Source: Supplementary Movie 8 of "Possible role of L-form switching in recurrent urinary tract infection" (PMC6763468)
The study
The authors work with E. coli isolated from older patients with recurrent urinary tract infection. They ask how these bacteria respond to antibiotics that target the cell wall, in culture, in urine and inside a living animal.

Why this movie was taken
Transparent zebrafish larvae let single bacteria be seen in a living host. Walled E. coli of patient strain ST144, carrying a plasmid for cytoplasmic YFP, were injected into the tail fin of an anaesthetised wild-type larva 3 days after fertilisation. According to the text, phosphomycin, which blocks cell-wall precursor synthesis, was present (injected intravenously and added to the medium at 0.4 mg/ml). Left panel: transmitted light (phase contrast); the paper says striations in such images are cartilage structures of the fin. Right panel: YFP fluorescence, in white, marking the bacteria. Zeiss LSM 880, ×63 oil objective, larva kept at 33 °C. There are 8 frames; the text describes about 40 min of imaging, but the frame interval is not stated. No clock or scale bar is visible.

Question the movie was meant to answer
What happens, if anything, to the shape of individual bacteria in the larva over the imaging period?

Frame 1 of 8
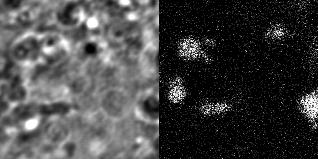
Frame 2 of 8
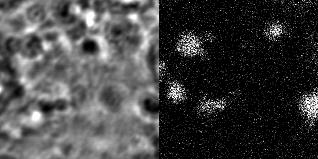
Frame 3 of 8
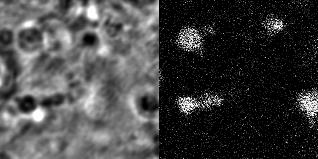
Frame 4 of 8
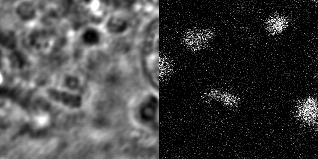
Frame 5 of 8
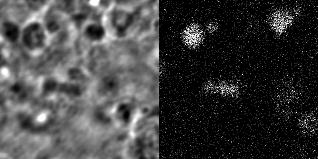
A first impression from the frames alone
Two places show the same pattern: a bright round body beside a small, dim YFP satellite. Seen: the largest round body has a small, separate, dimmer YFP companion in most frames. In frame 8 the former long bacterium ends in a similar arrangement, a bright sphere with a dim satellite. Inference: both could be products of one route, for example a cell escaping through a breach and leaving cytoplasm in a wall remnant, a pinched-off bleb, or an unequal late division. If so, the largest body had already completed before frame 1 what the long bacterium does at the end. The notes treat the two companions separately. Two cases could be chance.

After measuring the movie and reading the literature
Rounded bacteria beside a small glowing fragment
In a fish treated with a wall-blocking antibiotic, the one long bacterium seen to become round (1 of 1) ends as a large sphere plus a small fluorescent piece, and 1 of 3 other round bacteria examined has a similar small partner, whose origin was not filmed.

The tests that would decide this cannot be run here: there is no membrane, wall or DNA label, and no movie giving a satellite rate without drug. What follows is one event plus one compatible pair.

Two of four round bodies censused in this larva have a small separate YFP body beside them. Both are real signals. The upper satellite is present in seven of eight frames, far above the level at equal distance elsewhere, at a nearly constant offset while the main body moves. Tracking breaks in frame 4, where the main body's signal drops and no satellite resolves.

The lower pair is more informative, because its origin is in view. In frames 4-7 there is one connected fluorescent body 42-46 px long. In frame 8, labelled 5 min after the preceding panel, there is a 24 px sphere and a phase-dark satellite with about 12-14% of the pair's YFP. Both lie where the two ends of the rod should be after the field drift. Phase shows a notch roughly a third of the way from the left end in frames 5-7, on the satellite's side. The simplest reading is that an end lobe, already marked off, stayed apart when the larger part rounded. Whether it was an unequal division product or a separate cell in a chain is untested.

Some measurements go against a tidy account. The lobe's share of YFP falls from 25-39% to 17%, the right part gains far more than the left loses, and the total rises about 19%. So focus or geometry changed, and flow into the sphere, with a remnant left behind, is disfavoured rather than excluded. Against frame 6 the satellite is not brighter than the former rod end.

The first reader's bridge, that the upper body had already done the same thing, is only compatible with the data. Its formation precedes frame 1, and a bleb or neighbour would look alike. Two other round bodies here, and those in Movies 9 and 10, lack lasting satellites. In culture, the same strain under the drug shows several routes to small round bodies: beside a paling rod in Movie 5, near larger cells in Movie 4, and after mid-cell bulging in Movie 7.

The source paper displays both satellites in Supplementary Fig. 2A and says only that a rod became round. The nearest result opened is blebbing, fission and tubulation of fosfomycin-induced E. coli L-forms in culture. What remains new is one in-animal example of unequal outcome at first rounding, a minor case of a known kind.

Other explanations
1. The long body was two bacteria end to end and only the larger rounded: about 20%. For: the notch before rounding; chains occur in Movie 10. Against: YFP is continuous in frames 4-7. Not separable from unequal division without a membrane label.
2. Escape through a breach, leaving residual cytoplasm in a wall remnant: about 12%. For: the lobe's YFP share falls; treated rods in Movie 7 bulge and then become spheres. Against: satellite brightness is similar to the former rod end and it is phase-dark.
3. Pinched-off bleb: under 10% for frame 8, about 25% for the top pair. For: a small round grey body appears beside a rod as it pales in Movie 5 (frames 6-7); small round bodies lie near larger cells in Movie 4. Against, for frame 8: the lobe was there before. The Movie 5 case goes with lysis, while YFP is kept here.
4. Unrelated neighbours: under 5% for frame 8, about 35% for the top pair. For: crowded field, bodies entering and leaving the plane, the gap at frame 4. Against: stable offset in seven frames.
5. Noise, display or halo: under 2%, by the ring control and phase-dark counterparts.

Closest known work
Nearest, opened at passages: PMC4244569 (Mercier 2014): fosfomycin-induced E. coli L-forms proliferate by vesicle blebbing, fission and tubulation. Same drug and species, unequal products; differs in being in culture over days, after L-form growth is established. What is left as new is only one in-animal example at the first rounding.
PMC6763468 (source, opened): same movie; reports the rounding and erratic L-form division in culture, not the satellites.
PMC7991099 (Chikada 2021, opened at passages): E. coli conversion to L-form by penicillin, a second beta-lactam or fosfomycin in chambers; large spheres, and small oval cells in some conditions. Not in an animal.
PMC8372035 (opened at passages): beta-lactam bulging, swelling and lysis of E. coli; no surviving sphere-plus-satellite in the passages read.
PMC9981463 (abstract only): extrusion of Listeria L-forms from a breached wall.
PMC5123018 (abstract only): Listeria L-form external vesicles that stay transiently linked to the mother.

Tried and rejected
Noise or halo: rejected by the equal-distance ring control. Loss of YFP at rounding: not seen, the sum rises. Strict conservation of YFP: also not supported, because the right part gains 9.9k while the left loses 3.6k. A rule that every round body has a satellite: not supported, 2 of 4, 0 of 2 other larva movies. Emptied wall remnant: disfavoured, not excluded. Movies 9-10 as a no-drug rate control: set aside. Micrometre sizes: not given, as the Supplementary Fig. 2 bar length is not stated in its legend.

